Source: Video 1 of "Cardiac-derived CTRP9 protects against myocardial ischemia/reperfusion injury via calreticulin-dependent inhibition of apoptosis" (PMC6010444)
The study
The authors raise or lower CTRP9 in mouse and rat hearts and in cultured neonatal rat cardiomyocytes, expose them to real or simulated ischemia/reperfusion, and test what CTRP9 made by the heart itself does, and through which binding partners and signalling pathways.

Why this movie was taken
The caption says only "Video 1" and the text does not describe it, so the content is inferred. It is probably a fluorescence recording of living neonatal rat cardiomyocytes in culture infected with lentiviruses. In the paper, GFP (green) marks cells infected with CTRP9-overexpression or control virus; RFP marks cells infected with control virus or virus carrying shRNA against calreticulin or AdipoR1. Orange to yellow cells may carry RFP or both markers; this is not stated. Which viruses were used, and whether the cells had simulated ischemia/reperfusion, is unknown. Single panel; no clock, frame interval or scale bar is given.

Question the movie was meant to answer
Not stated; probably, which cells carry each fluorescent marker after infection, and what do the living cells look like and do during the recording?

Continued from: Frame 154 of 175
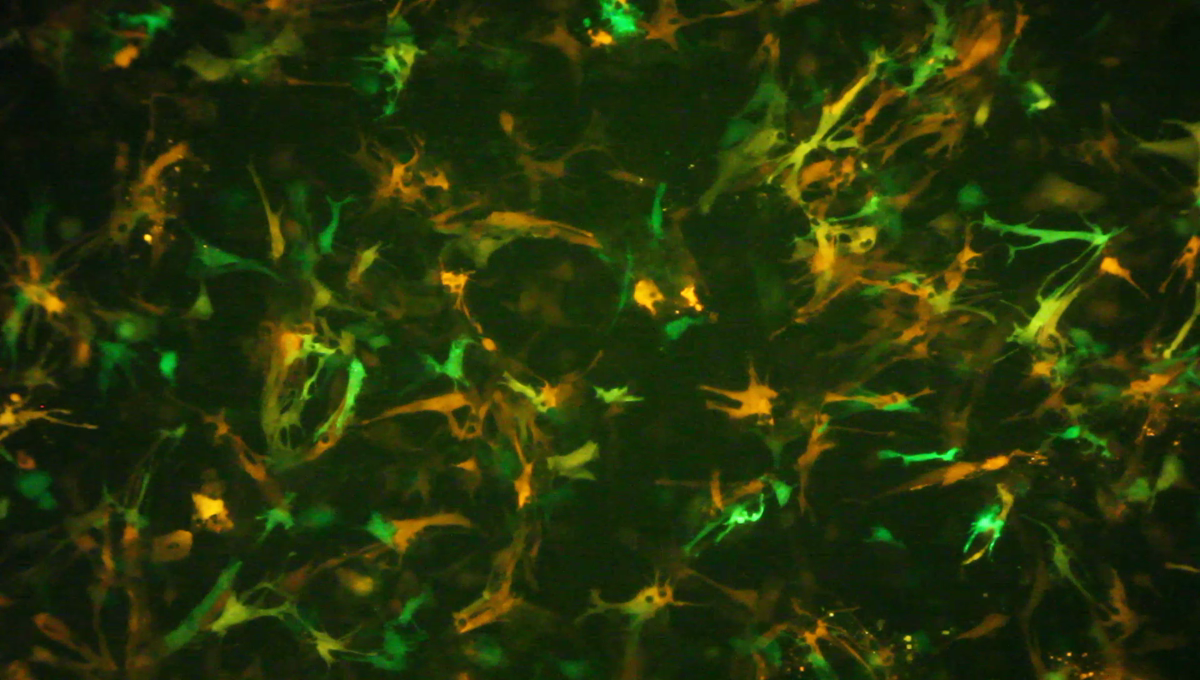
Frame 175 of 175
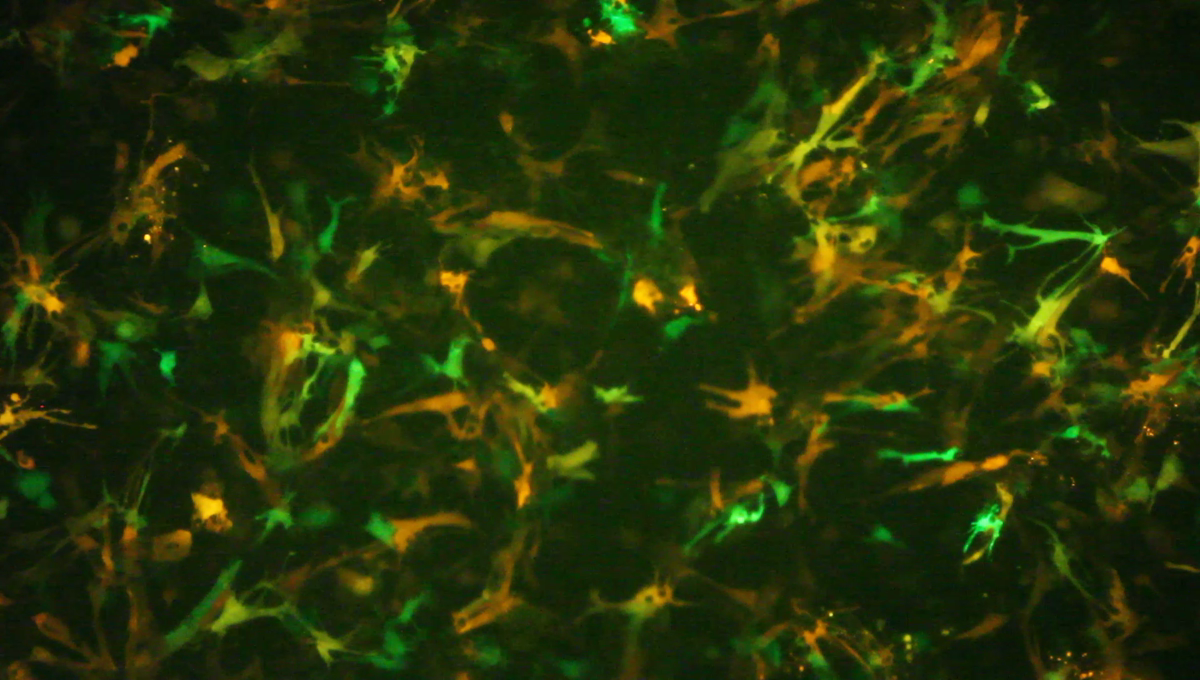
The culture is still beating as the movie ends, with peaks near frames 158 and 171, and it is part-way through relaxation at frame 175. The interval and strength of these beats are close to those of the first, so the cells show no run-down over the recording. The star-shaped RFP-positive cell is nudged at its body while its arms hold, the overlapping GFP- and RFP-positive pair beside it swings toward it and back, and the compact RFP-positive cells are carried along whole.

The whole field also slides slightly and softens from about frame 157; because every cell shares this, it is a stage or focus change and not retraction. No cell detaches or dies. GFP-rich, intermediate and RFP-rich areas move by similar amounts and nearly in time, so neither marker is linked to stronger or weaker beating. The movie therefore documents a living, coupled, beating culture with mixed infection. It cannot test CTRP9 signalling or protection.

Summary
The culture is a living, beating layer that contains cardiomyocytes, probably neonatal rat cells carrying lentiviral genes, possibly with fibroblasts. Each infected cell makes GFP, RFP or perhaps both. At frame 1 it is already a mosaic of mainly GFP-positive, mainly RFP-positive and intermediate cells, most of them attached, spread and meeting in clusters.

From frame 1 to frame 175 the cells beat 14 times, once every 12.7 frames or so. Each beat has a quick pull lasting about 4 to 5 frames and a slower recoil of about 8. Displacements are tiny, at most about 1 to 2% of a cell's length, and some processes stay anchored. Cells converge on local centres, some of them faintly labelled, so weakly labelled or uninfected myocytes probably do part of the pulling. Rhythm and strength stay steady, and marker brightness changes by only a few percent. No cell visibly migrates, detaches or ruptures. No clock is given, but every sixth frame almost repeats the one before, as when 25 frames per second are converted to 30. The movie then lasts about 5.8 s in real time and the cells beat about 140 times a minute, close to the 129 reported for control neonatal rat cardiomyocytes (PMC3440323).

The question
The movie answers the inferred question well for appearance and behaviour. Frame 1 shows which cells carry mainly GFP or mainly RFP, and frames 39, 128 and 175 show the same pattern. Intermediate hue suggests co-expression, but overlapping cells or spectral bleed-through could look similar. The cells are alive and beat together, and areas rich in GFP, RFP or both move by similar amounts and nearly in time. Because neighbours drag one another, this does not show that each marked cell contracts by itself. The movie does not identify the viruses or show ischemia/reperfusion, CTRP9 secretion or receptor knockdown. It therefore cannot show whether CTRP9 protects cells.

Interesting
1. The beat is almost simultaneous, but the crowded region beside the cell-poor area moves about 0.7 frame, some 0.02 s, before the far side, and does so in both halves of the movie. An impulse spreading through gap junctions could explain this, as could local differences in load. Confidence in beating is high, in spread of an impulse low to moderate. Fast calcium or voltage imaging, with a gap-junction blocker, would separate these.

2. Puncta near several cells carry mainly RFP-like or yellow signal, persist from frame 1 to frame 175 and rock with the beat, so they are probably attached to beating cells or inside them. They could be adherent debris, or RFP held in lysosomes, where RFP resists proteolysis while GFP is degraded (PMC9385206). Confidence in their movement is high, in their origin low. LysoTracker, a membrane dye and a death dye would test this.

3. Many labelled cells are slender or star-shaped, and no striations are resolved. Fibroblasts may be among the infected cells and be moved passively, so marker-linked effects could partly come from non-myocytes. Confidence is low to moderate, because young myocytes also branch. Staining for α-actinin and vimentin, scored against GFP and RFP, would show which cells were infected.

